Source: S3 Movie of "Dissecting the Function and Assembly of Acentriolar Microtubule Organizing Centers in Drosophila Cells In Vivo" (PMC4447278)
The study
The authors work on dividing cells of the third-instar Drosophila larval brain. They use mutants that lack centrioles, the core of the centrosome, alone or combined with other mutations, and ask how microtubules are nucleated and organised into a mitotic spindle in such cells.

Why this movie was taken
It follows the motor protein dynein in a live Sas-4 mutant neuroblast, which has no centrioles. The cell expresses Dlic-GFP (dynein light intermediate chain; red in the merge) and Jupiter-mCherry (microtubules; green in the merge). Note that the display colours are swapped relative to the fluorophore names. Three panels show the same field: merge on the left, and the separate channels in greyscale, apparently Dlic-GFP in the middle and Jupiter-mCherry on the right. Neighbouring brain cells are also in view. Brains were semi-squashed and filmed by spinning disk confocal. The printed clock is in seconds relative to nuclear envelope breakdown (0 s), from -840 s to 280 s, about 20 s per frame over 57 frames. No scale is given.

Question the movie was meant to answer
Where is dynein in a cell without centrioles before and during spindle formation, and how does its distribution relate to the microtubules?

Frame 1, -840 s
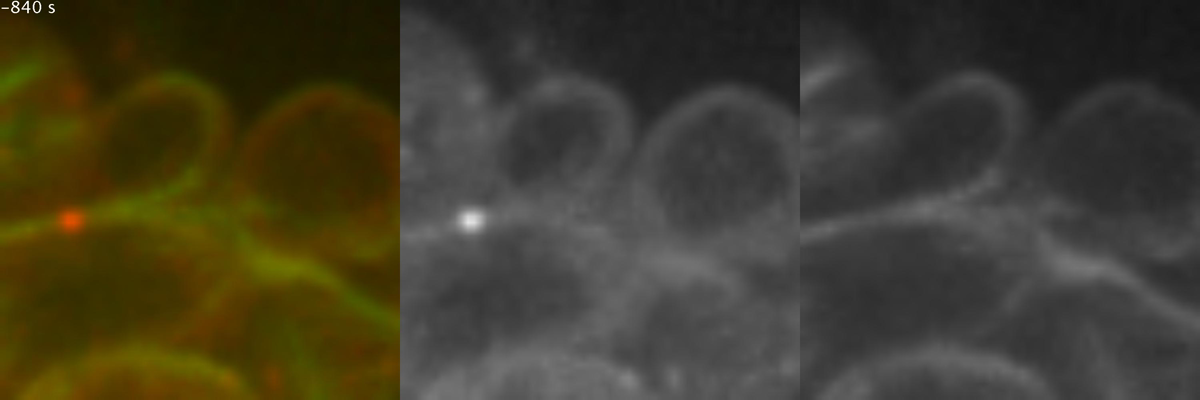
These are brain cells of a Sas-4 mutant larva, which cannot build centrioles. In a normal fly neuroblast, a centriole-based centrosome nucleates microtubules and matures before mitosis, and a pair of centrosomes then seeds the two spindle poles. Dynein, a motor that walks toward microtubule minus ends, helps gather those ends into poles and acts at the nuclear envelope, kinetochores and cortex. Without centrioles, spindles can still form from microtubules nucleated near chromatin, from existing microtubules and from acentriolar organising centres. The movie asks where dynein sits as this happens.

At 14 minutes before nuclear envelope breakdown, the dividing cell is still in interphase or very early prophase. Several large rounded areas exclude both Dlic-GFP and Jupiter and are probably intact nuclei, wrapped in thin cytoplasm where microtubules curve around them, as the close-up shows. Microtubules are densest in bundles running between these areas, with no radial aster. Dlic-GFP is mostly diffuse in the cytoplasm, apart from one compact, intense focus lying on a bundle. Jupiter shows no matching focus there, so dynein is concentrated without an obvious microtubule-organising centre. It may be a minus-end cluster or dynein-bound cargo, and a single frame cannot say which, or which cell owns it.

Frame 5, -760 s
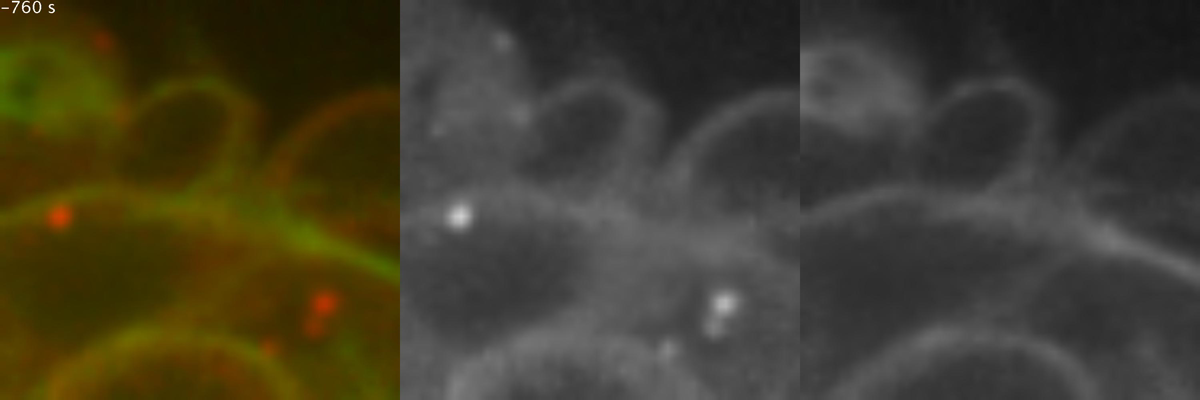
Dynein is now gathered in several discrete clusters rather than one, and none of those outside the mitotic neighbour is organising microtubules. From -820 s, new Dlic-GFP foci come into view in the cytoplasm away from the main bundle, and by -760 s a bright one with a fainter companion sits there, with another beside the lower curved envelope. Jupiter shows no spot or aster at any of them. Because the foci appear abruptly and shift position, they may have moved into the focal plane rather than assembled there. They could be dynein on cargo, or small minus-end clusters below Jupiter's detection.

The original focus persists but now lies just beneath the bundle, so it is probably not fixed to it. The bundle itself remains stable.

A neighbouring cell is probably in mitosis, well ahead of the tracked cell. Its parallel, spindle-like microtubule bundles taper toward one side at -780 s, then become a rounded array with dark gaps, as if the spindle turned or shifted plane. Here dynein does meet microtubule ends: a faint Dlic-GFP spot, roughly a quarter as strong as the original focus, stays near the outer tips of the bundles from -820 s. A row of fainter spots lies within the array at -780 s, possibly at kinetochores.

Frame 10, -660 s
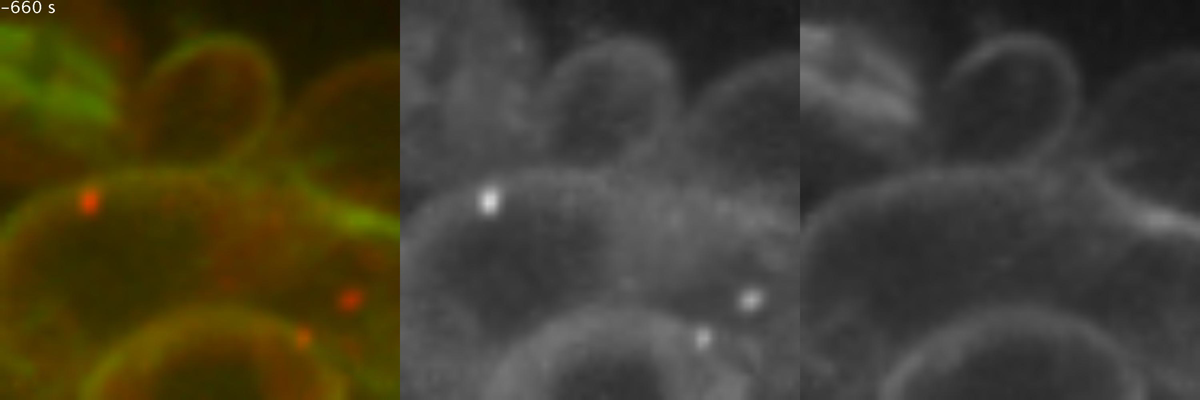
Dynein stays concentrated in a few compact foci, and outside the mitotic neighbour these still do not organise microtubules: Jupiter shows no spot or aster at any of them. The close pair behaves as two separate bodies. Its members resolve from -760 to -720 s, one shifting toward the microtubule bundle, and by -700 s only one is left. The other probably left the focal plane, though dispersal or fusion cannot be excluded.

The original focus moves along with the edge of the Dlic-poor area, probably the nucleus, so much of its apparent travel is tissue drift. This fits dynein held at or near the nuclear envelope, where it is known to bind before mitosis, but no continuous envelope rim of dynein is evident.

The long bundle keeps about the same strength along its upper course and is brightest toward one end, so these interphase microtubules remain organised without any dynein focus fixed to them. In the neighbouring cell, parallel bundles again flank a darker gap, and from about -720 s a band poor in Dlic-GFP also crosses this spindle, consistent with aligned chromosomes excluding both markers. Its faint dynein spot stays near the bundle tips until about -700 s.

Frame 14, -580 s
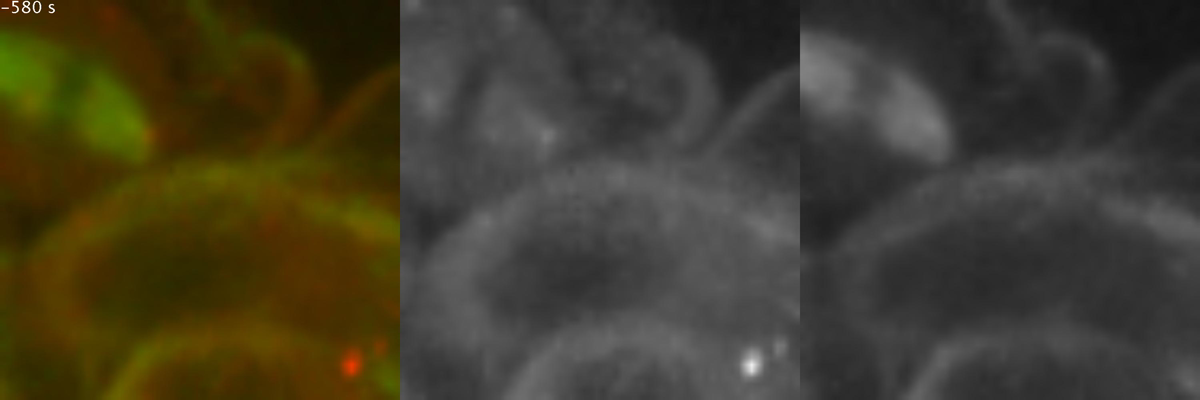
The tracked cell still has no dynein-marked spindle pole. Its long-lived Dlic-GFP focus at the edge of the Dlic-poor area stays bright until about -620 s, dims by -600 s and is almost gone at -580 s. It could be dispersing, but the nearby cytoplasmic rim also broadens and blurs, so it has probably left the focal plane. The other foci change position and number, with three distinct at -620 s, then one bright body and a faint companion near the lower envelope. They are mobile, but fusion is not established, and Jupiter still shows no aster at any of them.

The neighbouring cell now looks clearly mitotic: its bundles resolve into two dense half-spindles flanking a dark band, probably aligned chromosomes excluding both Jupiter and Dlic-GFP. Dlic-GFP spots within this spindle become brighter at -640 to -620 s, possibly at kinetochores. Another spot marks its tapered end at -640 to -620 s and again at -580 s, where dynein could be focusing minus ends. This neighbour belongs to the same mutant brain, and Sas-4 mutant neuroblasts are reported to form spindles that lack centrioles (PMC4660220), so it probably shows a bipolar spindle built without them.

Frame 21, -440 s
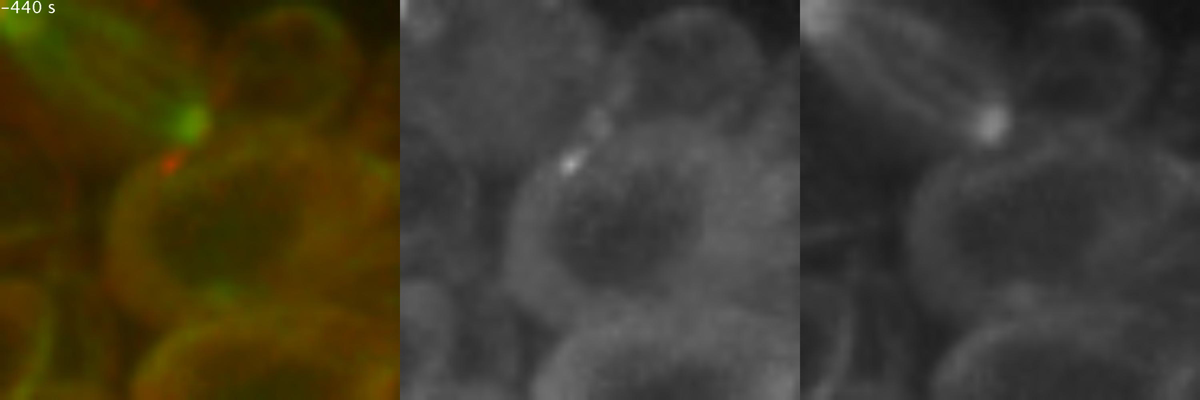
The neighbouring cell has gone through anaphase. Its two half-spindles stay dense, with a single band lacking Dlic-GFP between them, until about -500 s. At -480 s the gap in Jupiter widens, by -460 s Jupiter has retreated toward the poles, and at -440 s the visible pole is a compact spot with only thin, parallel microtubules running back toward the midzone. This fits kinetochore fibres shortening as chromatids move poleward, although the chromosomes are not labelled. The Dlic-GFP spots inside the spindle fade over the same period, as expected if dynein leaves kinetochores, but a faint spot recurs at or near the pole tip.

The tracked cell, probably the one just below this pole, has a rounder nucleus, and the microtubule bundle along its upper edge weakens after -480 s. Early mitotic rounding could explain both, as could a shift in focal plane. The bright lower foci are gone by -540 s. On the cell's upper rim, a Dlic-GFP focus returns at -520 s at the place beside the nucleus where the original was lost about a minute earlier, so it is probably the same body back in focus. It persists without a Jupiter aster. Near the pole, which cell owns each focus remains uncertain.

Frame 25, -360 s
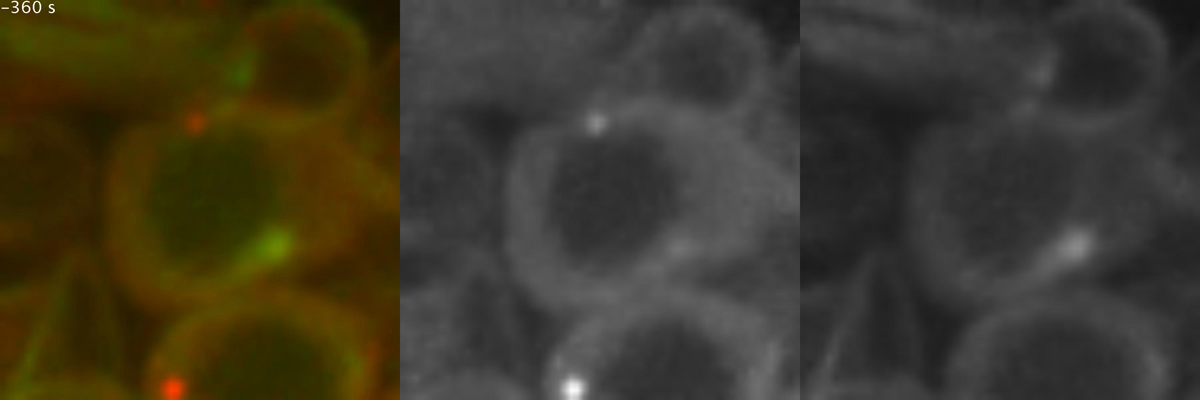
The tracked cell now gathers microtubules into a compact focus against its nucleus, the first candidate for an acentriolar organising centre. At -440 s Jupiter marks only a faint patch on the lower nuclear edge. The patch brightens at -420 s, dims to a streak along that edge by -400 to -380 s, then at -360 s appears as a bright spot, about twice the cytoplasmic level, with a tail hugging the nucleus. Existing microtubules may be clustering, or new ones may be nucleating there; entry into the focal plane could also explain the abrupt last step. A companion Sas-4 mutant cell likewise gathers Jupiter at a Cnn-marked focus beside its nucleus before breakdown. Dlic-GFP is only slightly raised at this spot, by about a fifth, so strong dynein accumulation does not precede it here. The nucleus still excludes Dlic-GFP, consistent with an intact envelope.

The strong dynein focus stays on the cell's opposite rim without a Jupiter partner, even as the neighbour's pole fades, so it is probably not part of that pole. Another bright dynein body, also lacking a Jupiter focus, appears in the cell below from -380 s. Compact dynein and microtubule focusing thus remain largely separate.

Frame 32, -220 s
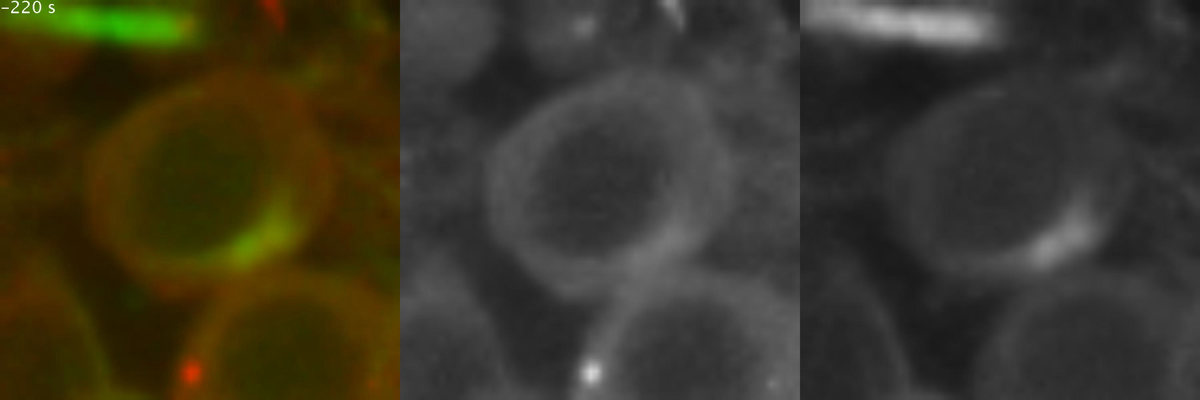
The tracked cell now keeps a persistent microtubule array on one side of its nucleus, which strengthens the case for an acentriolar organising centre. Jupiter dims to a streak at -340 s, so the earlier spot was not yet stable in view. It returns at -320 s as a wedge and then stays, with arms spreading along the nuclear edge. By -220 s it is elongated with two unequal lobes, not a round aster, perhaps because several minus-end clusters are loosely gathered. Dlic-GFP rises with the array from about -320 to -300 s and stays diffusely about 25 to 40% above the cytoplasm across the nucleus, so dynein could be helping to focus it. A companion asl mutant cell, which lacks such organising centres, shows no comparable array before breakdown. The nucleus still excludes Dlic-GFP.

The compact dynein focus on the opposite rim fades and is lost by about -240 s without having gained microtubules; dispersal or defocus could explain this. The cell below keeps its own.

In the dividing neighbour, parallel microtubules give way by -280 s to a dense, narrow bundle, probably a central spindle compacted during cytokinesis. Dlic-GFP is not enriched along it.

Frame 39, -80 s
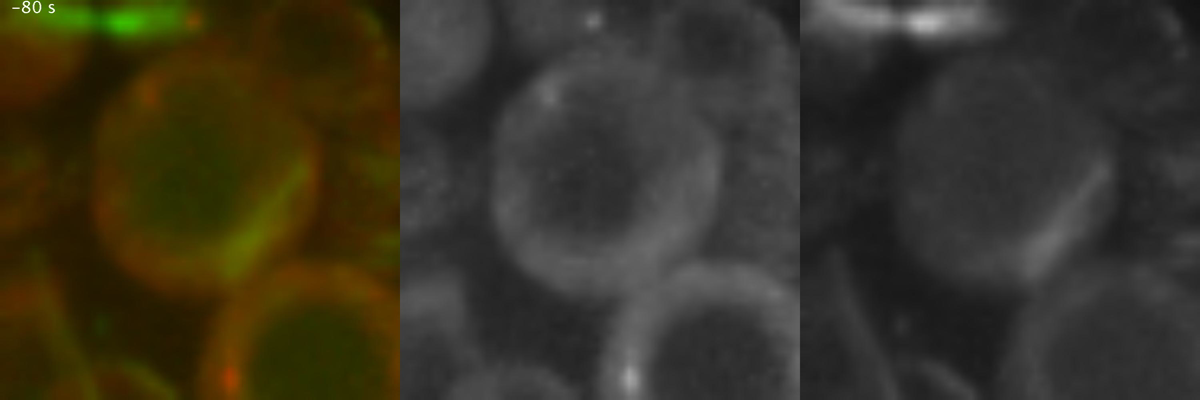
The tracked cell is spreading its one-sided microtubule array along the nucleus instead of condensing it into a pole. Jupiter shows a compact wedge until about -180 s. An arm then extends along the nuclear edge, two lobes stand apart at -120 to -100 s, and by -80 s they form a thinner, dimmer, straighter bundle. Loosely linked minus-end clusters may be sliding apart, or the array may be turning or partly leaving the focal plane. Dlic-GFP follows the array throughout, as a streak at -200 s and a softer band later, and stays roughly 30% above the cytoplasm across the nucleus. Dynein is thus modestly but persistently enriched here, without a compact pole focus.

A small dynein focus is visible on the opposite rim from -140 s, again without a clear Jupiter focus. It lies on the same part of the rim as the earlier one and may be that body returning to focus. The cell rounds up, as expected before mitosis. Its nucleus still excludes Dlic-GFP, though the boundary softens at -80 s, perhaps from defocus or early envelope change.

In the dividing neighbour, the central bundle gains a narrow waist beside a bright core, consistent with a maturing midbody.

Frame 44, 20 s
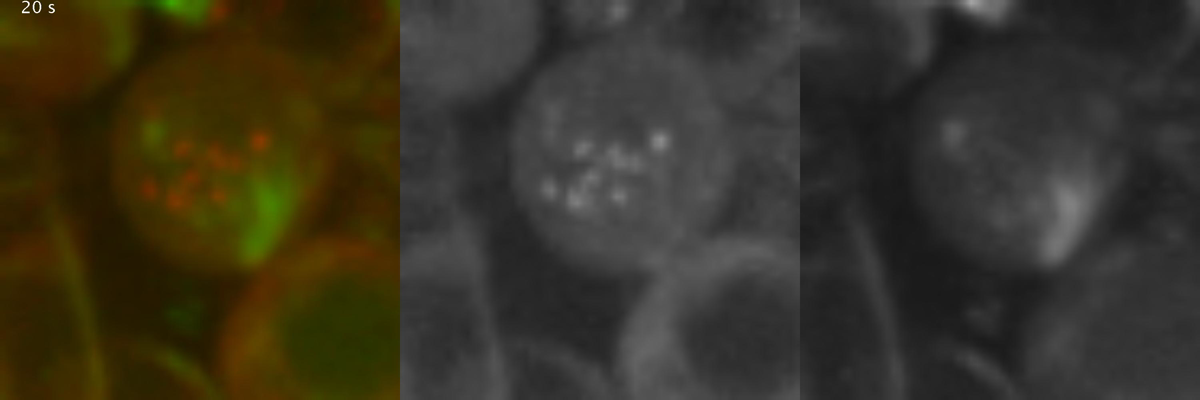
The tracked cell has entered mitosis: its envelope stops holding back Dlic-GFP, and microtubules gain access to the chromosomes. Dynein still avoids the nucleus at -40 s, but by -20 s the boundary blurs and faint spots appear inside. These brighten by 0 s and number about ten at 20 s, as cytoplasmic and nuclear signal even out. They are probably kinetochores, where dynein is known to load before stable attachment; chromosomes are unlabelled.

The one-sided Jupiter array persists through entry: it thickens from -60 s, then by -20 s turns from a bundle hugging the nucleus into a fan, narrow at the cortex and splaying inward. It now behaves like an acentriolar pole, with only a faint Dlic-GFP spot near its tip from -20 s, strongest at 0 s and well below the chromosomal spots by 20 s.

Across the cell, the dynein focus gains a Jupiter partner at -60 to -40 s, before the envelope opens. The Jupiter signal then holds while dynein there weakens through 20 s. This may be a second, smaller organising centre.

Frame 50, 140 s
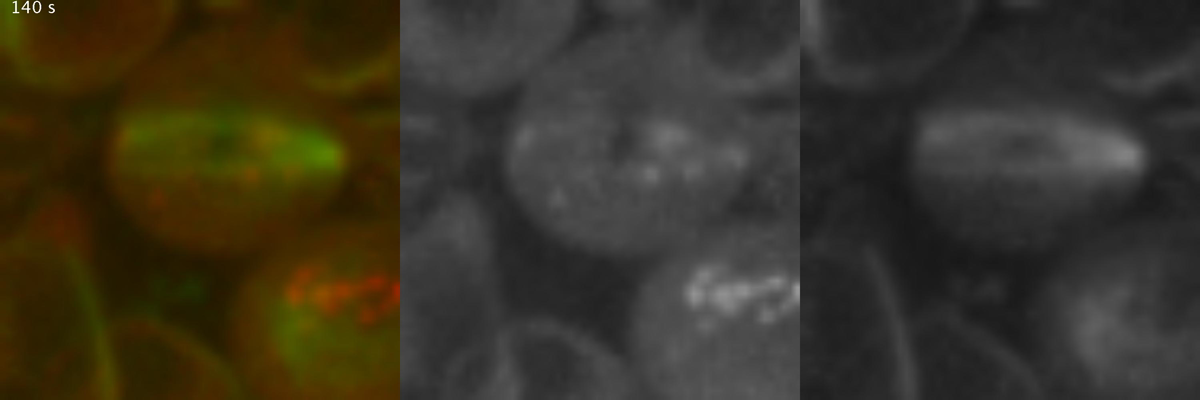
The tracked cell builds a bipolar spindle in about two minutes without centrioles, but its halves are unequal. The weaker opposite Jupiter focus is confirmed as a second pole: by 40 s a microtubule bundle links it to the dominant fan, and more bundles join by 80 s. The dominant pole swings along the cortex and is a broad bar at 80 s. By 140 s it tapers to a point while the other end stays blunt, so minus-end focusing is probably uneven. A central gap poor in Jupiter probably marks chromosomes.

Dlic-GFP stays bright on the chromosomal spots until about 100 s, then drops by about half at 120 s as faint signal spreads along the dominant half-spindle and rises modestly at its pole. This fits kinetochores attaching and dynein being stripped poleward, though defocus may contribute. Neither pole gains a strong dynein focus.

The cell below begins the same sequence. Jupiter patches brighten beside its nucleus from about 60 s, while Dlic-GFP is still excluded, so it too gathers microtubules before breakdown. Exclusion is lost between 100 and 140 s; spots appear at 120 s and form a bright cluster by 140 s. Its Jupiter signal becomes a diffuse mass, not yet a spindle.

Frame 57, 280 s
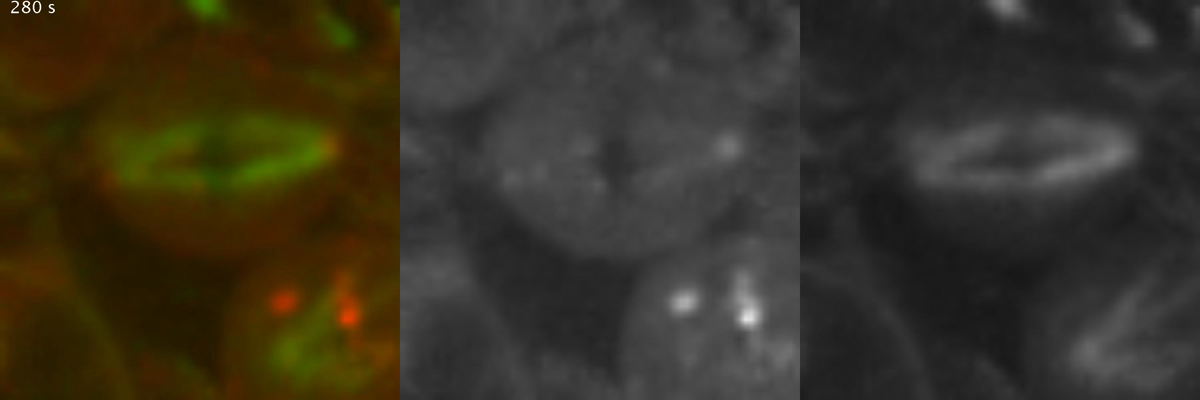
The tracked cell holds a bipolar spindle without centrioles, and its dynein has shifted from the chromosomes toward the poles. At 160 s the Dlic-GFP spots line up along the inner spindle, at 180 s one bright spot remains, and by 200 s mostly faint streaks and pole signals are left. This supports dynein being stripped poleward from attached kinetochores. The dominant pole carries its strongest focus so far at 160 s and keeps it at a similar, modest level to 280 s. The blunter opposite end shows intermittent spots that match the dominant pole only at 200 s. Dynein thus stays more steadily at the better-focused pole, which is compatible with maintaining focus but does not prove it. A central zone lacking Dlic-GFP probably marks aligned chromosomes. Anaphase has not begun; wild-type neuroblasts leave mitosis about 6 to 7 minutes after breakdown and Sas-4 mutants take longer (PMC4660220).

In the cell below, Jupiter condenses into a wedge by 200 s and then into splayed bundles. A separate Jupiter patch beside the spots at 180 s does not persist as a second pole. Its Dlic-GFP spots remain bright while fewer are visible, consistent with kinetochores lacking stable attachments and some leaving the focal plane.

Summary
Without centrioles, this Sas-4 mutant cell gathers microtubules into loose organising centres and refines them into a bipolar spindle around the chromosomes. Until about -440 s, dynein outside the mitotic neighbour sits in a few compact foci that organise no visible microtubules; drift makes it uncertain which cell owns each one. From -420 to -360 s, the tracked cell starts a one-sided array against its nucleus. The array returns after -320 s and persists, changing shape, with dynein diffusely raised there by about 25 to 40%. A smaller Jupiter focus forms at the opposite dynein focus by -60 to -40 s. Between -20 and 20 s the nucleus stops excluding Dlic-GFP, about ten dynein spots, probably kinetochores, light up, and the array becomes a fan-shaped pole. By 40 to 80 s bundles join the two poles. After 100 s the chromosomal spots dim as dynein rises along the spindle and at the dominant pole. By 280 s the spindle is bipolar, with one end better focused and modestly marked by dynein; anaphase is not seen. A neighbour in the same mutant brain enters anaphase at about -480 s.

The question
The movie answers this partly. Location is fairly clear. Before breakdown, dynein is mainly cytoplasmic and excluded from the nucleus, with a few bright foci; the main microtubule array carries a modest, diffuse enrichment that lasts as long as the array does (-320 to -60 s). At entry, dynein loads onto probable kinetochores far more strongly than onto the dominant pole (20 s). As the spindle becomes bipolar, dynein leaves those spots and settles at the better-focused pole (120 to 280 s), while the blunter pole is marked only intermittently. One opposite-rim dynein focus does coincide with the second organising centre, from -60 to -40 s. The movie cannot show whether dynein focuses the poles, because dynein is not perturbed, there is no centriolar control, chromosomes are unlabelled and foci may leave the focal plane. Companion movies support reading the early array as an acentriolar organising centre: a Sas-4 mutant cell gathers Jupiter at a Cnn focus before breakdown, and an asl mutant cell without such centres shows no comparable array.

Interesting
1. Bright dynein bodies lack visible microtubule partners (-840, -580 and -360 s), yet one on the tracked cell's rim disappears and returns at nearly the same place and finally coincides with the second organising centre. They could be dynein on cargo, tiny minus-end clusters or reporter aggregates. I am confident of the mismatch in these frames, not its cause, and only moderately sure the rim focus is one body. Co-imaging gamma-tubulin, Cnn and endosome markers in full z-stacks, in mutant and control cells, would test this.

2. The two poles mature unequally: the early array becomes the tapered pole, the later focus a blunter one. An early start may favour minus-end focusing, or the blunt pole may be tilted. I am moderately sure. Measuring pole width in three dimensions in many cells, then ablating the early array, would separate these, and polarity markers would show whether the dominant pole has a preferred cortical side.

3. The cell below keeps large, bright Dlic-GFP spots at 280 s beside splayed microtubules. These may be unattached kinetochores, but it carried a bright focus before mitosis, so some could be persisting bodies. I am unsure. A kinetochore marker with Mad2 imaging would decide.

